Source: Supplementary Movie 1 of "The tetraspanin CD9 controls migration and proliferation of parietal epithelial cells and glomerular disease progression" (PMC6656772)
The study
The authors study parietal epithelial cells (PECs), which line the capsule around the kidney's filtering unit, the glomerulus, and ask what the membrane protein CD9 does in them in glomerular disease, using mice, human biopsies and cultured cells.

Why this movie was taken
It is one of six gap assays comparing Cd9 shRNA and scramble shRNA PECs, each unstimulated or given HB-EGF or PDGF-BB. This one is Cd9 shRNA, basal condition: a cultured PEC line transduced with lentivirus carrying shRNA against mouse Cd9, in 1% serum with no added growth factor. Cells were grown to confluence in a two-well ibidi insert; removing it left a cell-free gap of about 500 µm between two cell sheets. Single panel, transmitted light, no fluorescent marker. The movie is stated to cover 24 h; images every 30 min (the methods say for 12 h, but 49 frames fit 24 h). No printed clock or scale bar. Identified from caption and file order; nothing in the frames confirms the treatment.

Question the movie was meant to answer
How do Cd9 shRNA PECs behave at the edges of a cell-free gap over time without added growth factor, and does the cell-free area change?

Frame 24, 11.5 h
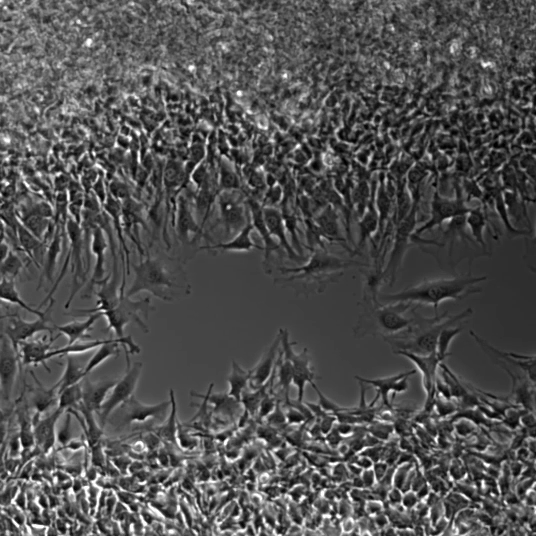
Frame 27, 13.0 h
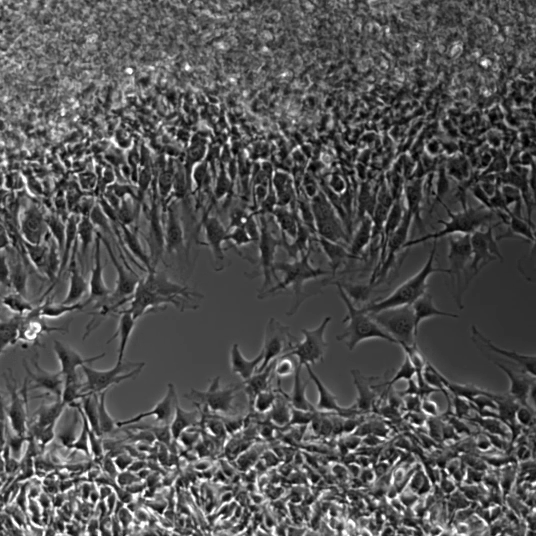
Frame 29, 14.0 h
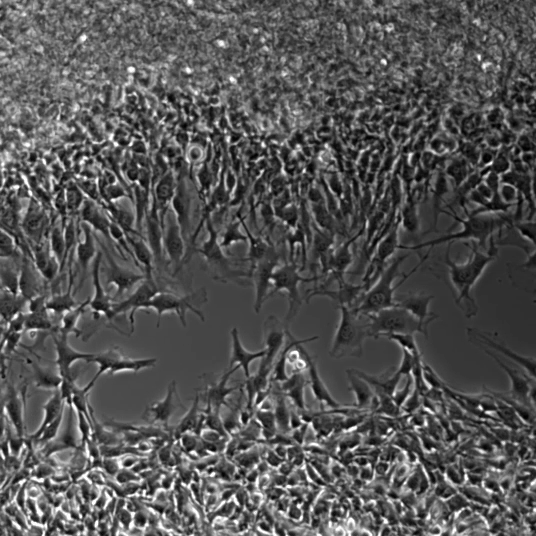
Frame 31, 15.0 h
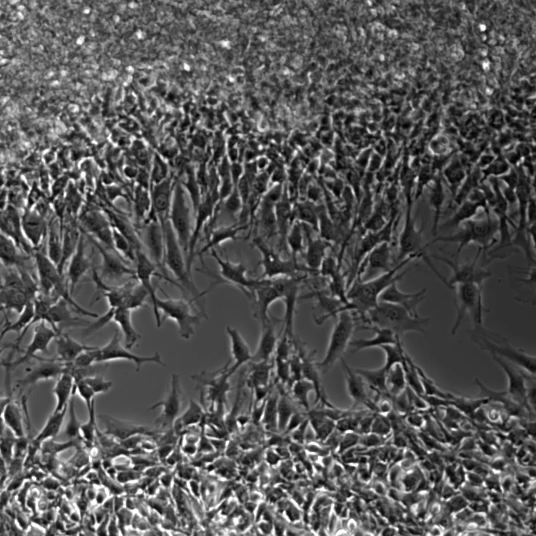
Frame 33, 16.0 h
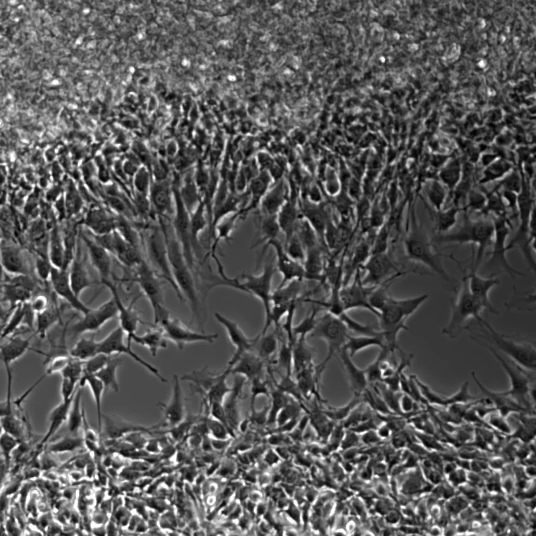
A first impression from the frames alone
A big-nucleus cell can be followed for about 10 h to a likely division inside the sheet. Frames: a broad cell with a conspicuous nucleus keeps nearly the same place from about 10.5 h to 21.0 h while slimmer neighbours stream past. At 21.5 h an unusually large oval, bright-rimmed cell lies at that place, and by 22.0 h two large dark cells lie next to each other there. This is one of the few rounding events with a recognisable mother, so it supports division better than most events in the notes. Inference: the cell may have been in late S/G2 or polyploid, and not migrating as it prepared to divide. Identity across 30-min gaps is likely but not proven.

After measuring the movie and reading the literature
One tracked cell divides inside the sheet
One kidney capsule cell a few rows behind the closing edge can be followed for about ten hours until it rounds up and two cells take its place within an hour, which is almost certainly ordinary cell division; its nucleus is not clearly larger than others, and it was not consistently stiller than its surroundings.

What cannot be tested comes first: there is no DNA marker and one image per 30 min, so ploidy, cell-cycle phase and chromosome separation are out of reach, and everything below concerns one cell.

That cell, a few rows behind the upper sheet's front, almost certainly divides. Its nucleus, with an outlined rim and two or three nucleolus-like bodies, is visible by eye from about 10.5 to 20.5 h. Step-by-step tracking is firm from 13.5 to 20 h and weaker before, with weak links at 10.5 and 13 h. A template made from three frames recognises the nucleus in 8 of 8 independent frames between 15 and 20 h. The match weakens at 20.5 and 21.0 h and is at chance at 21.5 h. At 21.5 h a bright oval covers the cell's own footprint; at 22.0 h two separate dark cells lie there, with older neighbours accounted for beside them. Two dark bodies alone are common, in 9-14% of random footprints, but the full sequence of brightening and then two new bodies was found in none of 5,780. Fading nucleus, rounding, then two cells is the usual order of mitosis, and halo with rounding is its described sign in phase contrast. I put division at 93%. Against it: the lower daughter is lost after 22.0 h, and the template gives a weak match again at 23.5 h.

The additional claims are weaker. The nucleus is not clearly big: by eye about 11-13 px against 10-14 px in other legible nuclei; the automated measure failed. The rounded cell is larger than three rounded cells in the scramble basal movie (median rim radius 10.8 against 8.0-9.2 px), but an outline does not give DNA content. It was not consistently still: it moved faster than half of nearby points in 9 of 18 steps. It was slower in 7 of 10 steps from 15 to 20 h, so a late slowing is possible but untested as preparation for division. Points nearer the gap advanced more than points behind in 18 of 18 steps, enough to make it look left behind.

In the other movies, 1 of 9 sampled rounding candidates was a clear division and 1 probable, both in scramble basal cells, so division is not limited to the Cd9 knockdown; no rates are compared.

The paper measures proliferation by Ki67 and uses these movies for gap area. The division is not described in what I read, but PECs were known to divide in culture and division inside migrating sheets is documented in keratinocytes. As a finding it is ordinary.

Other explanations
Rivals to division, about 7% together:
(1) A loose or neighbouring rounded cell settled on the spot, 3%. For: single 30-min frame. Against: the mother nucleus fades and is lost at that time, and the footprints match.
(2) The two cells at 22.0 h were existing neighbours, 3%. For: two dark bodies are common by chance. Against: none of that size in the footprint at frames 43-44; the adjacent cells are separately visible.
(3) Death-related rounding, 1%. Against: no fragments, two dark cells follow.

Modifiers of the division reading:
(4) Polyploid mother, about 5%. For: the rounded outline is larger than three Movie 4 rounded cells (1 against 3) and third of 146 detections. Against: nucleus width within the neighbours' range; an oval may be an elongating mitotic cell. DNA not measured.
(5) Migration paused in preparation for division, about 10%. For: slower than half its surroundings in 7 of 10 steps from 15 to 20 h. Against: faster in 9 of 18 steps overall; one cell.
(6) Long late S/G2: cannot be tested; visibility for 10 h gives no phase.

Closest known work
Nearest: PMC3329559 (opened), the source of primary PEC cultures: PECs are highly proliferative and kept for over 35 passages. Same: cultured mouse PECs divide. Differs: no gap assay, no Cd9 knockdown. Left as new: only that one division is visible in this movie.
PMC6656772 (source, opened): Ki67 in the same cells; no live division described.
PMC6131553 (opened): divisions inside migrating keratinocyte sheets with labelled nuclei and nuclear movement about 30 min before mitosis; different cells, serum re-stimulated.
PMC6414815 (opened): finds mitosis in phase contrast by halo and rounding, then tracks back and forward; same signature, other cell lines.
PMC7810998 (opened): nuclear hypertrophy and rare binucleate PECs in diabetic mice; relevant only if this nucleus were large, which is not supported.

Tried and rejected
Automated nuclear ring radius gave 7-19 px for this same nucleus and was discarded, so nuclear size rests on by-eye readings. The first rounded-cell detector gave no output; its replacement also catches debris and bright patches, so its counts were not compared between movies. The first nuclear template included the frames it was tested on and was repeated with held-out frames. 'Two dark bodies' as a stand-alone test was rejected because 8.7-13.7% of random footprints pass it. The maximum rim radii in a check include neighbours' halos, so only medians are used. Tracking before frame 22 was ambiguous. Searches for PEC time-lapse division, CD9 with cytokinesis and migration-division trade-off gave nothing closer.

